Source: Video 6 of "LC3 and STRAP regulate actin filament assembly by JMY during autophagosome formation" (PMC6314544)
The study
The authors use live imaging of cultured human U2OS cells, gene knockouts and purified proteins to ask how JMY, a protein that can nucleate actin filaments itself and through the Arp2/3 complex, is regulated in the cytoplasm during autophagy.

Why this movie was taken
It compares cells without and with CK666, a drug that inhibits actin nucleation by the Arp2/3 complex. Cells express GFP-LC3 (green, marks autophagosomal membranes) and JMY-mCherry (red); overlap of the two appears yellow to orange. Left panel: no CK666. Right panel: with CK666. The panels show different cells at different magnifications, each with its own 5 µm scale bar. Spinning-disk confocal imaging at 37°C, 1 s between frames; the clock printed in the right panel runs from 0 to 59 s. Whether these cells were fed or starved is not stated for this movie.

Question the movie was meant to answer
How do puncta carrying LC3 and JMY behave over about one minute without and with CK666, and do the two conditions differ?

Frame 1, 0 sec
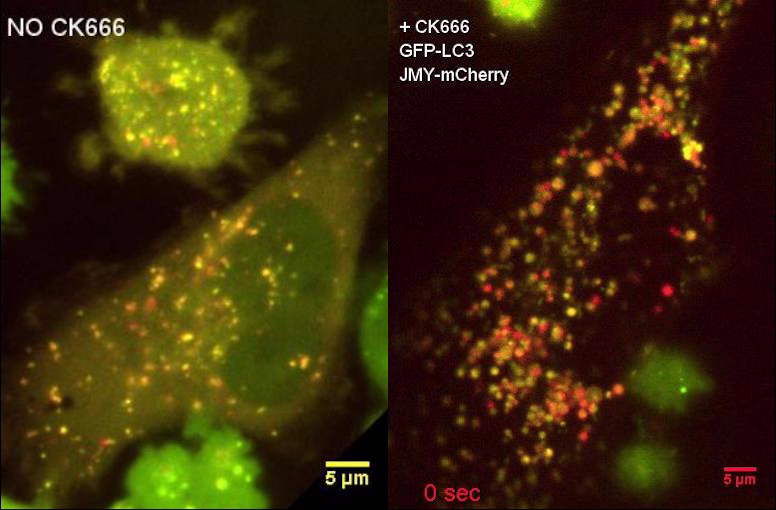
Autophagosomes are membranes that enclose cytoplasmic cargo for delivery to lysosomes, and LC3 becomes lipid-anchored to them as they form. Earlier work showed that an LC3-binding motif brings JMY to autophagosomes, where it makes actin both directly and by activating Arp2/3 (PMC4532831); branched networks can push vesicles along. CK666 blocks most Arp2/3 branching, although complexes containing the ArpC1B subunit resist it (PMC11316031), and should spare JMY's own nucleation, so the comparison asks how far the movement of these compartments depends on branched actin. Actin itself is unlabelled, so any role for it must be inferred from motion.

In the spread untreated cell, JMY has already joined many LC3-bearing membranes: small double-positive puncta lie through the cytoplasm and crowd beside the nucleus, while a few carry mostly JMY. A diffuse pool of both proteins remains in the cytoplasm, whereas the nucleus holds relatively more LC3 than JMY. The rounded neighbour also has double-positive puncta.

The CK666-treated cell also keeps JMY and LC3 together, so full Arp2/3 activity is probably not needed to maintain their association. Its puncta are not clearly denser per area, but they are larger, about 1.3 µm across against 0.9 µm, and rounder, with local clusters and little diffuse signal. Drug, expression level or autophagic state could explain this. One frame cannot show motility.

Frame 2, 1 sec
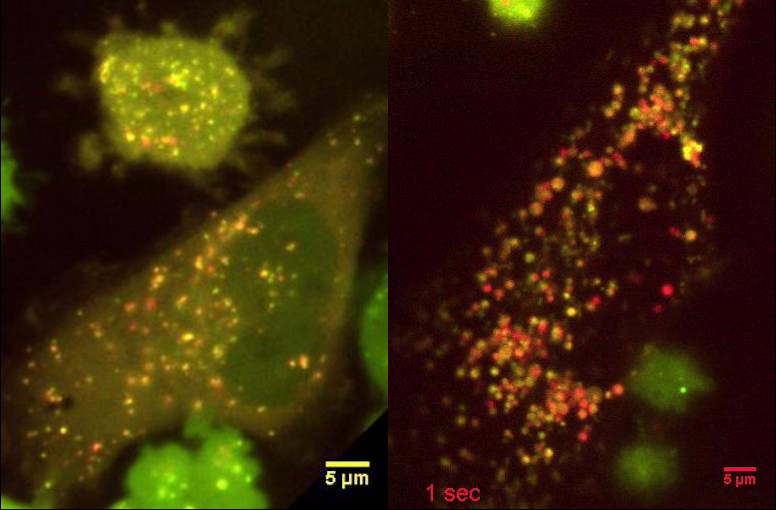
Most LC3- and JMY-bearing membranes in both cells stay within about their own diameter over this second, so neither population is in fast, widespread transport. In the CK666-treated cell the large round compartments, and the groups they form, keep almost the same arrangement. That would fit compartments that are tethered, crowded or lacking a propulsive force, but one second cannot separate these from ordinary pauses.

In the untreated cell, small puncta toward the end far from the nucleus change position slightly. One JMY-rich punctum there appears about 1 µm from its earlier place, if it is the same object. Actin assembly or a microtubule motor could produce such a step, as could one punctum leaving the focal plane while another enters it.

JMY and LC3 remain together on most puncta in both conditions, with no clear recruitment or loss. A difference in motility is not yet established.

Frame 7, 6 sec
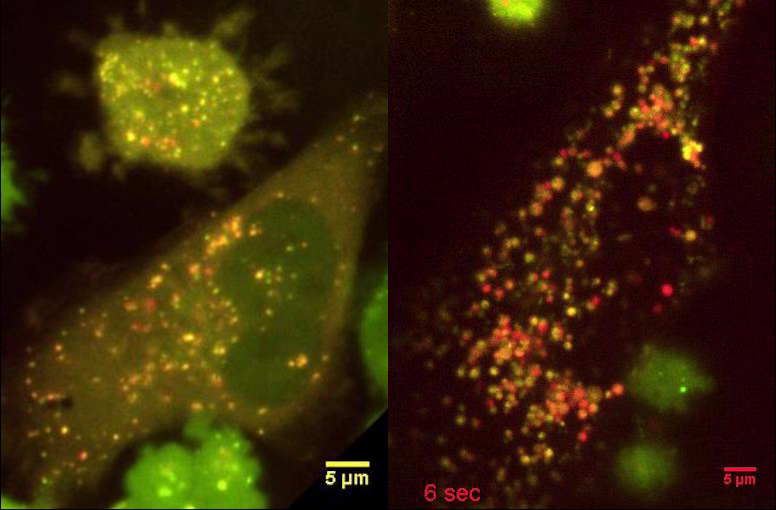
The two cells now begin to differ in how freely their LC3- and JMY-bearing membranes move. In the untreated cell, a JMY-rich punctum far from the nucleus continues outward, covering roughly 1.5-2 µm, mostly in the first two or three seconds, before nearly stopping. Its stepwise path makes the earlier displacement more likely to be real transport than an exchange of objects in focus. Nearby puncta spread into a short row beside a dark, probably vacuolar, compartment, while others partway to the nucleus gather into a short chain. Run-and-pause motion and alignment could come from actin pushing, but a microtubule track with motors would look similar. Most other puncta only jiggle, so transport is selective.

In the CK666-treated cell, the large compartments and their clusters keep their arrangement; only some small puncta shift. That fits a need for Arp2/3 in propulsion, though larger size and crowding could also restrain them. JMY stays with LC3 in both.

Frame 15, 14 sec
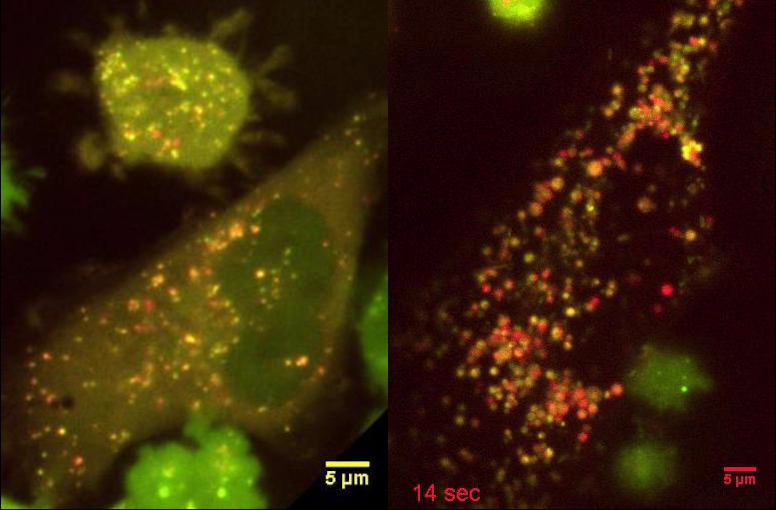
The untreated cell carries two small double-positive puncta on slow, steady runs while most LC3- and JMY-bearing membranes rearrange locally. One crosses the nuclear region toward the far cell margin at about 0.3 µm/s; the other travels the opposite way along that margin, from the tapered end of the cell toward the cell body, at about 0.4 µm/s. Straight paths in both directions suit microtubules, while an even, slow speed without pauses would also suit continuous actin growth.

Elsewhere, the short chain partway to the nucleus passes through a brighter, compact grouping and then loosens by 14 s, while the row beside the dark compartment breaks into separate puncta, arguing against stable tethering or fusion. The JMY-rich punctum far from the nucleus stays nearly still, then shifts about 1 µm farther outward late in the interval, consistent with pausing and restarting. The larger JMY-rich compartments nearer the nucleus barely move.

In the CK666-treated cell, clusters and isolated compartments hold their arrangement for another eight seconds, making a brief pause less likely. Most faint, isolated puncta hold still as well, so crowding alone is a poor explanation. Reduced Arp2/3-driven propulsion is plausible, as is a wider effect of the drug or a different state of this cell. JMY still accompanies LC3 in both cells, so retaining JMY on these membranes does not by itself ensure movement.

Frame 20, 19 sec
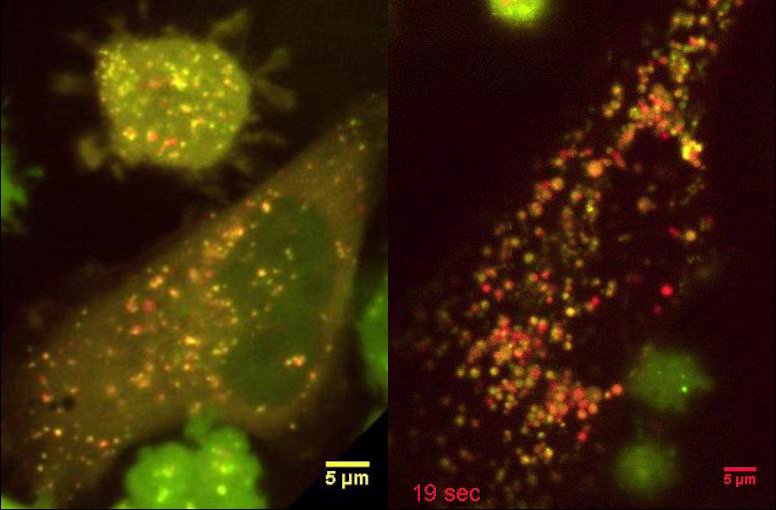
The untreated cell now makes its fastest directed runs so far, and their direction complicates a simple outward push. The JMY-rich punctum far from the nucleus, the one that had crept outward, reverses and travels about 3.6 µm back toward the cell body, with its fastest step, roughly 1.5 µm in a second, between 15 and 16 s. Another double-positive punctum leaves the group beside the nucleus and accelerates about 3 µm along the nuclear edge. That group itself draws out into a curved streak near 17 s, then separates into a row, as if pulled or pushed along a shared path. Reversal and these speeds suit microtubule motors well; actin assembled by JMY or Arp2/3 could also contribute. The two slower puncta on the far side of the nucleus keep gliding evenly past each other, so burst and steady transport coexist; most other puncta only jiggle.

In the CK666-treated cell, clusters and large compartments still hold their arrangement, although one faint, small punctum creeps slowly, so transport is not wholly abolished. Moves of 3 µm by brighter puncta would be obvious even at its lower magnification, so the contrast strengthens, although compartment size still differs between the cells.

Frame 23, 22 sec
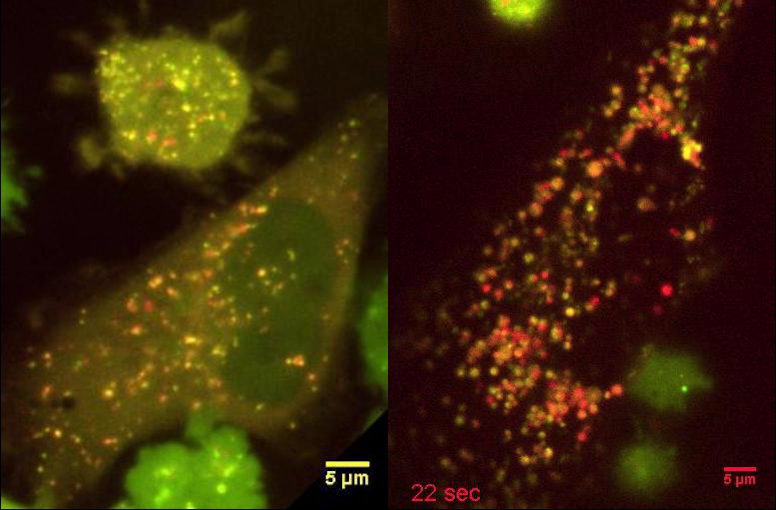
In the untreated cell, the most conspicuous rearrangement involves the LC3- and JMY-bearing membranes crowded along one edge of the nucleus. The punctum that had run ahead there does not continue its long run: by 20 s its position is occupied by two closely spaced puncta, and by 22 s by a short, elongated row. The compact group behind it stretches second by second into a streak along the nuclear edge, by only about a micrometre. This repeats the drawing-out near 17 s, so the area probably offers a shared path. A microtubule bundle or local actin pushing could do this, as could deformation of a tubular membrane.

Transport is not confined to this edge. On the far side of the nucleus the two steady puncta go on in opposite directions, and from 20 s an LC3-bearing punctum sets off the other way along the nuclear margin, away from the crowded group.

The larger JMY-rich compartments and the cluster overlying the nucleus stay put, and the JMY-rich punctum that reversed earlier has nearly stopped, so its run was a burst between pauses.

In the CK666-treated cell, clusters and large compartments remain fixed apart from small jitter, which extends the contrast without resolving its cause.

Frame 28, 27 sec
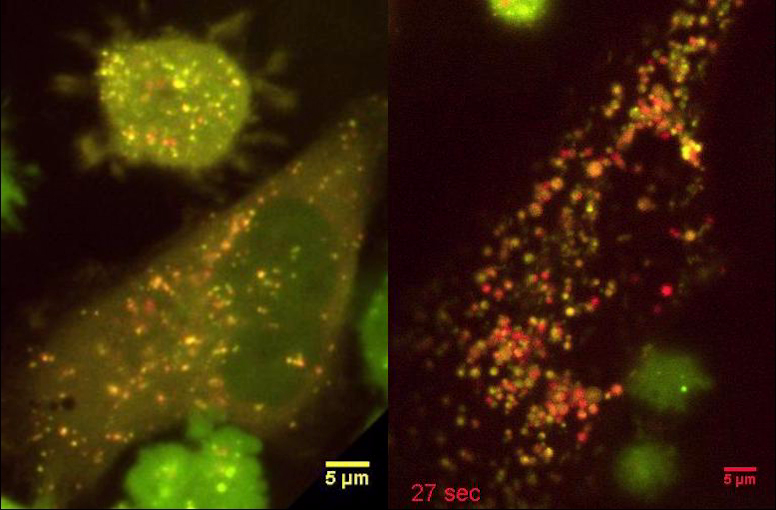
The untreated cell now sends LC3- and JMY-bearing membranes both ways along the nuclear edge. The leading row falls back by about 2 µm as the streak behind it lengthens, and from 24 to 27 s the two close into one nearly continuous, beaded line. Meanwhile a small double-positive punctum just ahead of them does the opposite: it leaves the nuclear edge at about 23 s and runs some 3 µm along the cell margin toward the tapered end. Movement in both directions along a shared path is easiest to explain by opposing motors on microtubules. Actin pushing from changing sites remains possible, and the beading makes a single stretched tubule less likely.

Farther along the nuclear margin, a small punctum richer in LC3 than its neighbours looks rod-shaped as it advances at about 0.6 µm/s, lying along its own path. The punctum that had been crossing the nuclear region reaches the far cell margin near 26 s and turns along it. The larger JMY-rich pair stays put, so mobility still differs among JMY-bearing compartments within one cell.

In the CK666-treated cell, clusters and large compartments again keep their arrangement.

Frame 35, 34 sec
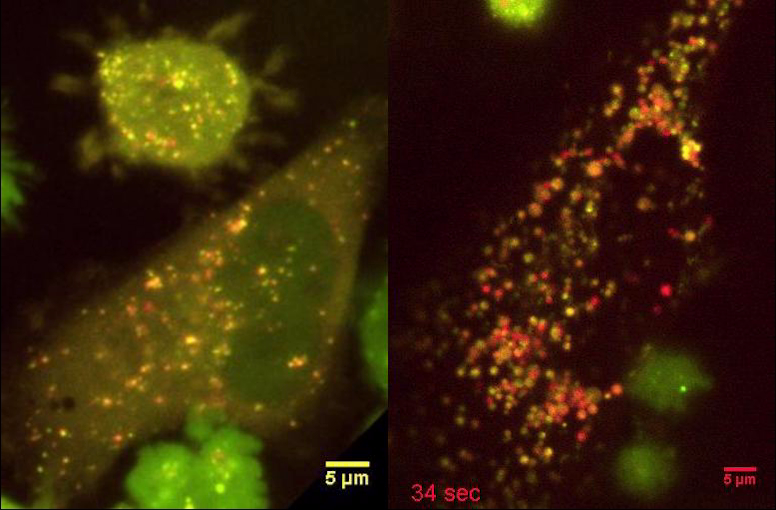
The untreated cell combines the break-up of its beaded line with sustained transport toward its tapered end. The line of LC3- and JMY-bearing membranes along the nuclear edge reaches its longest, most continuous form at 28 s, then breaks within one or two seconds into a compact group at the leading end and a looser group a few micrometres behind, and both largely hold their places to 34 s. The line was therefore probably separate compartments sharing a path, though rapid scission of a tubule is not excluded.

Ahead of it, the double-positive punctum that left the nuclear edge near 23 s keeps going along the cell margin, pausing briefly near 28-30 s and moving fastest, about 1 µm/s, at 30-32 s; it has come about 8 µm before it slows. The punctum that turned at the far margin follows that edge the same way at a steady 0.3 µm/s. A run with pauses fits motors; unbroken, even gliding leaves actin growth equally possible.

Partway out from the nucleus, other double-positive puncta form a brief streak at 28 s and then resolve into a spaced row. The larger JMY-rich pair remains nearly still.

The CK666-treated cell again shows only small jitter, with no comparable runs, drawing-out or separation of its clusters. JMY stays with LC3 in both cells.

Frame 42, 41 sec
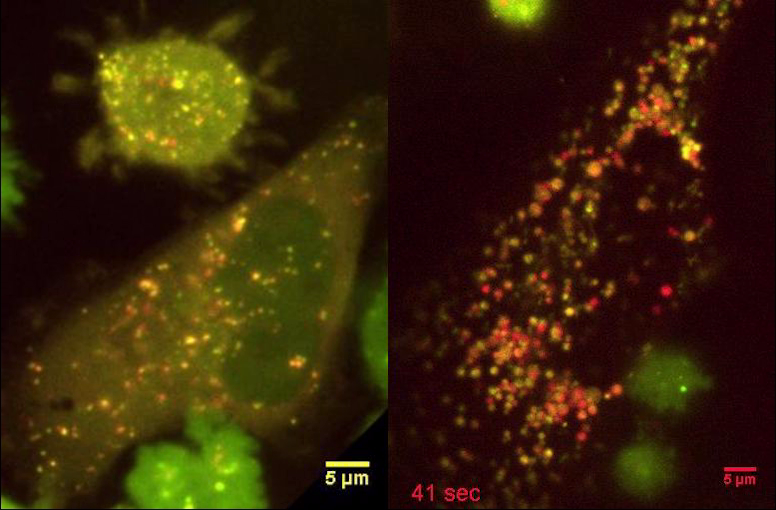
The untreated cell now remodels a JMY-rich compartment that had barely moved. The outer member of the larger JMY-rich pair loses its compact form by about 38 s, and by 39-41 s a faint streak slants some 3 µm from it, away from the nucleus. The streak carries some LC3 but is relatively richer in JMY than ordinary puncta. Because it persists over several seconds, blur from one fast punctum is unlikely. It could be a membrane tubule drawn out by a motor, or JMY lying along an actin tail; without an actin or membrane label these cannot be separated, and several small puncta lining up remain possible.

Nearby, a bright double-positive group lengthens briefly near 38 s and then compacts. Farther out, other puncta close into a slanted chain and loosen again, repeating the transient alignment seen before. At the far cell margin, the steadily gliding punctum continues at about 0.3 µm/s.

The CK666-treated cell keeps its clusters and large compartments in place and shows no comparable streak; one faint, small LC3-bearing punctum starts to move from about 38 s. The absence of streaks would fit a role for Arp2/3 in this remodelling, but one event in one cell is weak evidence.

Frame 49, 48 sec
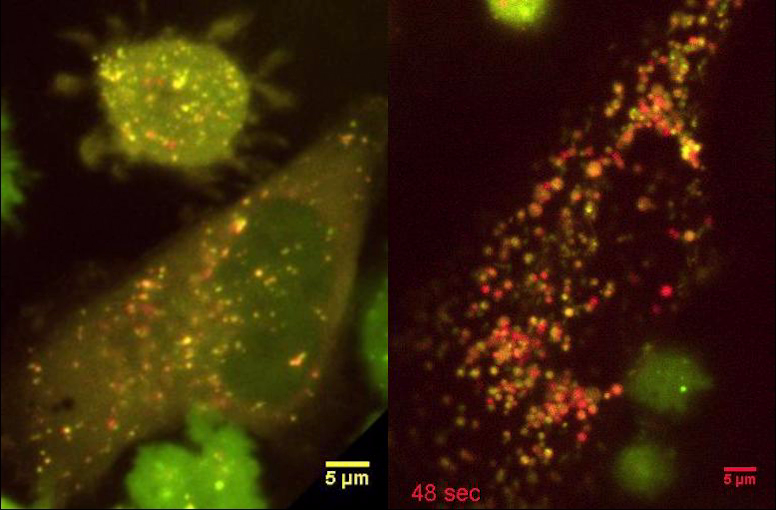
The untreated cell resolves its JMY-rich streak rather than keeping it. It bends into a thin curve at 44 s, looks slanted again at 46 s, and has largely gone by 48 s. A flexible membrane tubule that retracts or breaks, or a short-lived actin tail carrying JMY, would both fit, as would loss of focus.

Beside it, the compact double-positive group separates into a row of puncta, and the bright group next to the nucleus also opens into a short row by 48 s. Both groups therefore probably held several clustered compartments. Farther out, a bright double-positive punctum shifts about 1.8 µm toward the nucleus between 41 and 44 s while it dims, then fades into diffuse signal among its neighbours. It may have left the focal plane, and so short a move does not identify a motor. On the far cell margin, the gliding punctum keeps its even pace toward the tapered end.

The CK666-treated cell's large compartments and clusters stay put, yet a faint, small LC3-bearing punctum near its edge completes a move of about 3 µm by 46 s. Directed movement is therefore possible in this cell but rare, which argues against a complete block of transport or a dead cell.

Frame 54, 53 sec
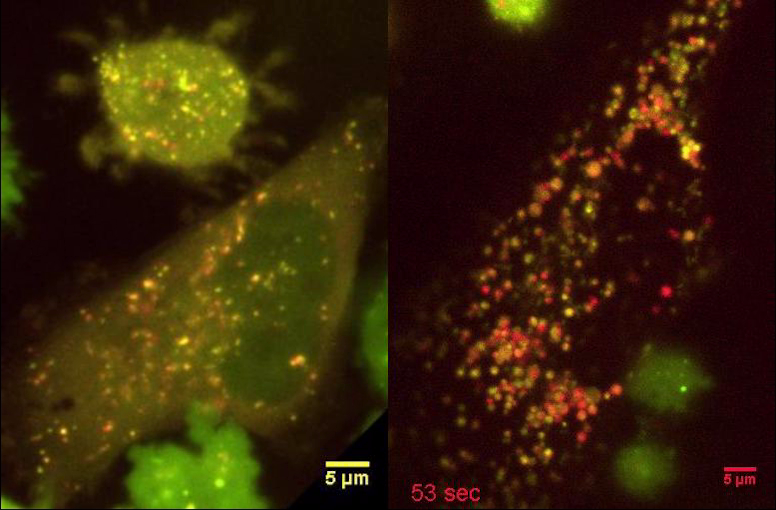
The untreated cell again draws its nuclear-edge group of LC3- and JMY-bearing membranes into a line. The group lengthens to about 2 µm by 50 s and 3 µm by 52 s, then looks beaded at 53 s, with a JMY-richer band of puncta trailing behind it. Repeated stretching along this edge strengthens the idea of a lasting shared path, most simply a microtubule bundle, although actin could also push or align the membranes there. This line holds its shape for several seconds, so motion blur is unlikely; the beads favour clustered compartments, though a deformed tubule remains possible.

Partway out, the double-positive row tightens into compact puncta, while the JMY-rich material beside it looks rounder by 51-52 s than at 48-50 s. That fits a tubule or actin-associated extension collapsing back, but focus could contribute. On the side away from the nucleus, the JMY-rich punctum that ran in earlier hops about 1.4 µm outward between 48 and 49 s and drifts back, and beyond it a thin streak of about 2 µm appears near 52-53 s.

The CK666-treated cell keeps its clusters in place, showing only small jitter.

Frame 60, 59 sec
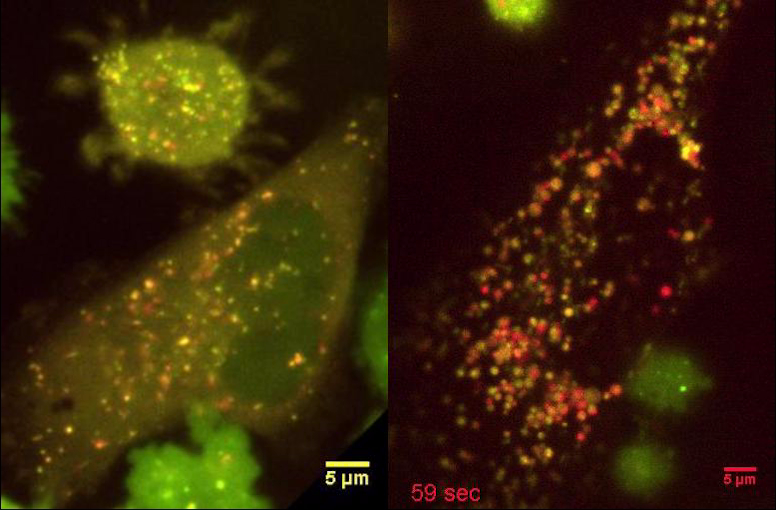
The untreated cell ends with another burst of transport, made by the same JMY-rich punctum that crept outward and then reversed earlier. It lies away from the nucleus until 55 s, runs about 3 µm farther outward by 57 s, looking elongated at 56 s, and then turns back by about 1 µm. Repeated reversals of one compartment fit engagement of motors of opposite polarity, though actin pushing from changing sites could also start and stop this abruptly. The punctum at the far cell margin slows as it nears the tapered end, after gliding almost without a stop for most of the minute. Along the nuclear edge, the line loosens into separate puncta from about 54-55 s, favouring clustered compartments over one tubule; the JMY-richer band behind it remains.

The CK666-treated cell keeps its clusters and large compartments in place to the end. Across the minute, bursts, long steady runs and transient alignment occur without the drug, whereas with it movement is limited to jitter and a few faint puncta, while JMY stays with LC3 in both. This is consistent with Arp2/3-built actin supporting mobility, but two main cells with compartments of different size cannot prove it, and the directed runs may also need microtubules.

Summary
LC3 is lipid-anchored to forming autophagosomes. In other work JMY binds LC3 and builds actin, alone and through Arp2/3 (PMC4532831), which could move these membranes. Here JMY stays with LC3 on most puncta in both cells for the whole minute.

In the untreated cell, most puncta jiggle while others travel in two ways. Some move in bursts between pauses: one JMY-rich punctum creeps outward early, runs about 3.6 µm back at 14-19 s, then runs about 3 µm outward again at 55-57 s, and another double-positive punctum runs about 8 µm along the cell margin at 22-35 s. Others glide steadily at 0.3-0.4 µm/s: one crosses the nuclear region in about 25 s, turns at the far margin near 26 s and follows it for about 10 µm more, while another takes the opposite direction along that margin for 11 µm between 2 and 31 s. Puncta along the nuclear edge repeatedly draw into a line and separate (17-34 s, 48-59 s), probably as separate compartments sharing a path. A JMY-rich streak forms by 39-41 s and is largely gone by 48 s.

In the CK666-treated cell, clusters and isolated compartments keep nearly the same arrangement from 0 to 59 s; only a couple of faint puncta creep 2-3 µm. Loss of Arp2/3-driven propulsion could explain this, but so could differences in cell state or compartment size.

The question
The movie answers the descriptive question clearly for these cells and the causal one only partly. Over 5 s, a tracked punctum typically moves about 0.4 µm without CK666 and 0.1 µm with it, and moves over 1 µm make up roughly a fifth of cases against about 1 in 100. The rounded untreated neighbour is as mobile as the spread cell. With CK666, most faint and isolated puncta hold still as well as clusters, so crowding alone is a poor explanation; in another untreated cell of the study (Video 5), even a dense cluster of large compartments rearranges more within a minute. JMY remains with LC3 in both, so their association probably does not need full Arp2/3 activity. The contrast fits Arp2/3-built actin supporting mobility. However, there is only one treated cell, its compartments are larger, some Arp2/3 complexes resist CK666 (PMC11316031), and neither actin nor pre-drug behaviour is shown here.

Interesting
1. JMY-rich material with relatively little LC3 forms a streak beside compact puncta at 38-47 s. It could be a membrane tubule or JMY along an actin tail. Confidence is low to moderate, because aligned puncta or focus changes remain possible. Imaging JMY with a live actin probe and a membrane marker, at several focal depths, would separate these.

2. Steady gliding at 0.3-0.4 µm/s in opposite directions, a turn along the cell margin and abrupt bursts at 1.5 µm/s occur in one cell, so more than one mechanism may move these membranes. LC3-positive autophagosomes are known to move on microtubules (PMC2995476); even, slow gliding could instead be actin-driven. Confidence is high for two kinds of motion and low for their causes. Labelling microtubules and actin, then comparing nocodazole or dynein inhibition with CK666, would test this.

3. The CK666-treated cell has larger, rounder, more clustered compartments and little diffuse signal. In other work CK666 reduced autophagosome number (PMC4532831), so this cell's many compartments may instead be stalled or mature ones, or reflect expression level or autophagic state. Confidence in a drug effect is low. Following the same cell before, during and after washout, using the inactive analogue CK689 and a lysosomal marker, would test it.

